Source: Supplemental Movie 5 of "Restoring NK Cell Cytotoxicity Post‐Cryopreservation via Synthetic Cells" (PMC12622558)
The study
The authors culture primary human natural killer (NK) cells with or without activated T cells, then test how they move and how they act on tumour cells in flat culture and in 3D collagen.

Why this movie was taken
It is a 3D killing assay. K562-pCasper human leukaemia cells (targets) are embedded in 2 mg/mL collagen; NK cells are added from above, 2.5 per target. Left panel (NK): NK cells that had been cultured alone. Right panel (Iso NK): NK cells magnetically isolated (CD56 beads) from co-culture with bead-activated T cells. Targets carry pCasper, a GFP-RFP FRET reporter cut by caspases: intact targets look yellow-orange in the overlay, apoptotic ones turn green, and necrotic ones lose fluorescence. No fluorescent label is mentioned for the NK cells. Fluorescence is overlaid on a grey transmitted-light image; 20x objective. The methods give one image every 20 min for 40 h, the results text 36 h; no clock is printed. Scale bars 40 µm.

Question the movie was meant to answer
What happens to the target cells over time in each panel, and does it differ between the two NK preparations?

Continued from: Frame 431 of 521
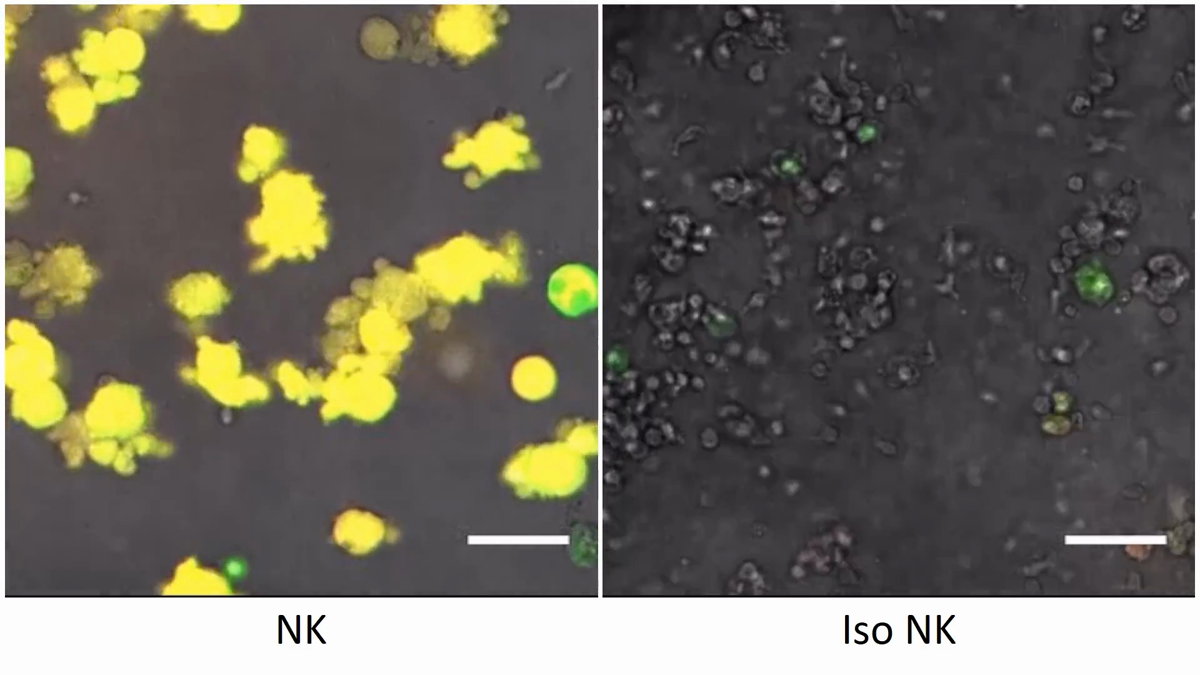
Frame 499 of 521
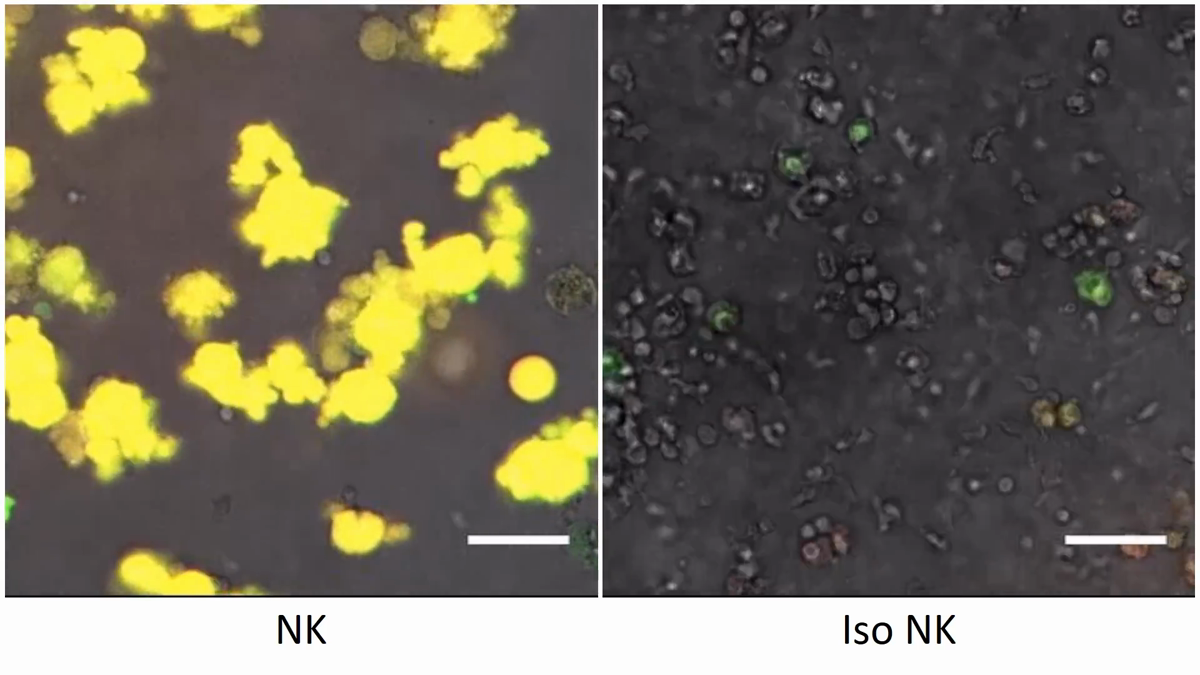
Apoptosis runs to membrane failure in the NK panel's right-edge target. It holds bright cleaved reporter, then loses its remaining RFP signal and swells, and within the next 20-40 min becomes a dim, granular body with a faint haze around it, and finally a near-unlabelled ghost. This is secondary necrosis. It lysed roughly 14 h after caspase activation, about a third of the movie. Small unlabelled cells pass nearby just before rupture, but no lasting attachment is visible, so the trigger remains unknown.

The other NK-panel targets mostly stay alive. A central cell extends a thick protrusion whose tip pinches off; the detached piece keeps uncleaved reporter for a short time, then vanishes, perhaps by lysis or by moving out of focus. Other cells reshape their lobes while keeping uncleaved reporter, so contractile remodelling still fits better than apoptosis. The bottom target becomes larger and two-lobed, perhaps by division; the cleaved body beside it briefly enlarges again, then goes. A dim target near the left edge brightens in both reporter halves, GFP slightly faster, which is not evidence of caspase commitment.

Iso NK targets show no recovery: only small, weakly fluorescent remnants persist. Unlabelled cells still rearrange among them, so some NK cells probably remain motile.

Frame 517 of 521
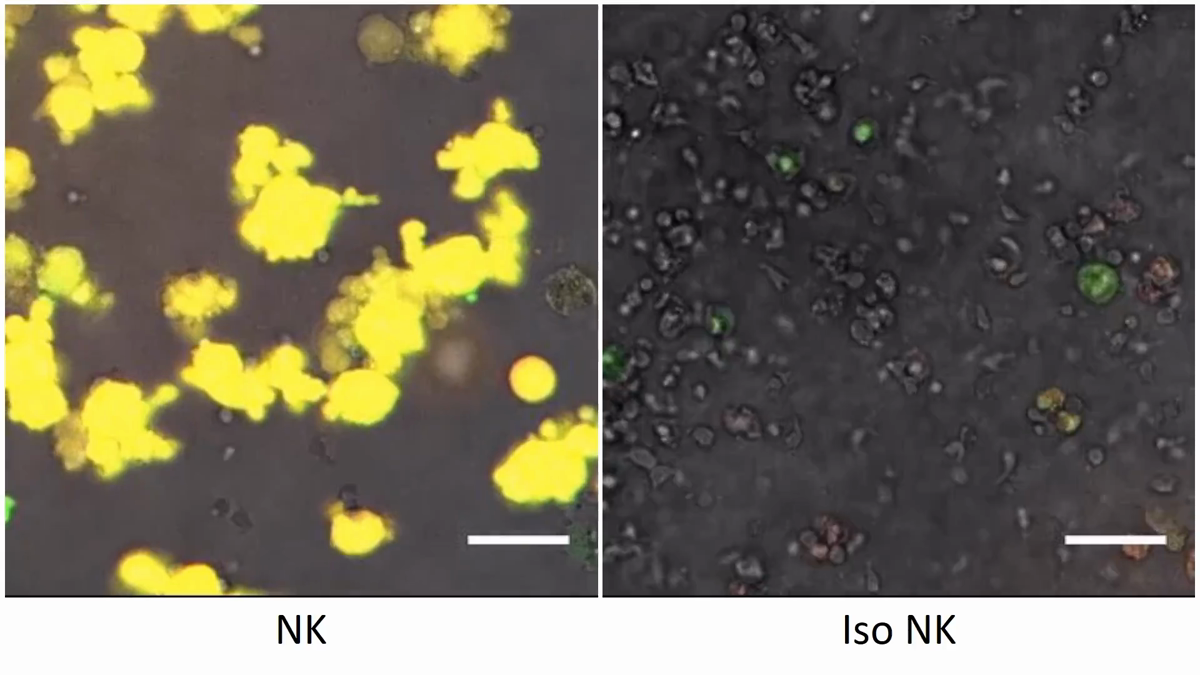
The two preparations end with opposite outcomes: K562 targets mostly survive with the NK cells cultured alone, while almost none remain intact with Iso NK cells. In the NK panel, survivors keep uncleaved reporter and remodel actively: the bottom target briefly pushes out and withdraws a protrusion, a central cell extends a thin process, and the lower-left cluster sends out a new lobe. The brightening left-edge target does not lose RFP, so caspase activation there is not shown; a small cleaved body beside it is only a fragment. Small unlabelled cells, probably motile NK cells, change position in the open collagen below these targets without visibly triggering death. They are few, so scarce arrival could explain much of the survival, though not every encounter ends in killing.

In the Iso NK panel, an irregular, caspase-cleaved remnant near the right fluctuates in outline and looks rounder in the last image, with no consistent change in area or reporter; it is better read as a stable corpse than as a cell about to lyse. Unlabelled material, much of it changing place from image to image, covers about a fifth of the gel, roughly ten times the share in the NK panel. Better infiltration, persistence or proliferation of Iso NK cells therefore probably contributes, but debris is mixed in and killing per contact remains unresolved.

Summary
K562 leukaemia cells sit in collagen that NK cells must infiltrate from above. NK cells normally deliver perforin and granzymes on contact, and caspase cleavage of pCasper reports the resulting apoptosis. The 521 frames hold 121 distinct images, which at one per 20 min span 40 h.

Until frame 93 (7 h), targets in both panels kept uncleaved reporter and some divided; one unlabelled cell had fragmented. In the Iso NK panel the first caspase activation came at about 8 h, and by frame 161 (12 h) slender unlabelled cells, probably NK cells, had touched targets that then died. By frame 229 (about 18 h), nearly all had activated caspases. By frame 295 (about 23 h), many had lost reporter, probably through secondary necrosis, and frame 431 (33 h) shows mostly remnants among rearranging unlabelled cells.

With NK cells cultured alone, targets became lobed and brightened, and their reporter area grew about fivefold (an overestimate, because saturated signal spreads), mostly uncleaved to the end. A few died, notably the right-edge cell, which activated caspases by frame 295 and lysed near frame 465.

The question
Target fate clearly differs in these two fields. With NK cells cultured alone, most targets survive and expand through frame 517, with only sporadic apoptosis and lysis. With Iso NK cells, killing starts after a lag of 7–8 h, is nearly complete by frame 229, and leaves few fluorescent remnants by frame 431. Frames 93, 229 and 517 show this best.

The movie answers the question clearly at this level, but only partly explains it. Unlabelled material, much of it motile, comes to cover about a fifth of the Iso NK gel but only 1–2% of the NK gel, so more killers probably arrive, persist or divide there. Faster killing also seems likely: in the study's flat-culture movie, where no gel must be crossed, Iso NK cells removed most intact targets within 4 h while NK cells cultured alone left most. NK cells are unlabelled here, few contacts can be followed, and each condition has one field. Without a target-only panel, spontaneous death is unmeasured, and a few residual T cells cannot be excluded.

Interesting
1. Iso NK killing comes as a wave after a long lag (frames 161–229), while small unlabelled cells become abundant around the targets; they keep increasing after the targets are gone. Infiltration time, recruitment by early killers, serial killing or NK proliferation could explain it. The wave is clear; its cause is uncertain. Label NK cells, track depth and contacts in 3D, and block chemokine receptors or division.

2. Surviving NK-panel targets become lobed and brighter (frames 229–517). Both reporter halves rise, so apparent shifts toward cleavage there mostly reflect brightening into display saturation. Proliferation with daughters held together by collagen, contractile blebbing or sublethal NK attack could contribute. Targets under NK cells alone also expand and stay uncleaved in the study's other 3D movie, which favours growth. Saturation could still hide partial cleavage. Compare targets without NK cells, adding a nuclear label, a myosin inhibitor and unsaturated ratio imaging.

3. The delay from caspase activation to lysis varies: many Iso NK targets lose reporter by frame 295, within hours, the Iso right- and left-edge bodies hold it until about frame 325, and the NK-panel right-edge cell took about 14 h. Repeated perforin hits might hasten lysis. This is tentative; test with a membrane-integrity dye and perforin-deficient NK cells.

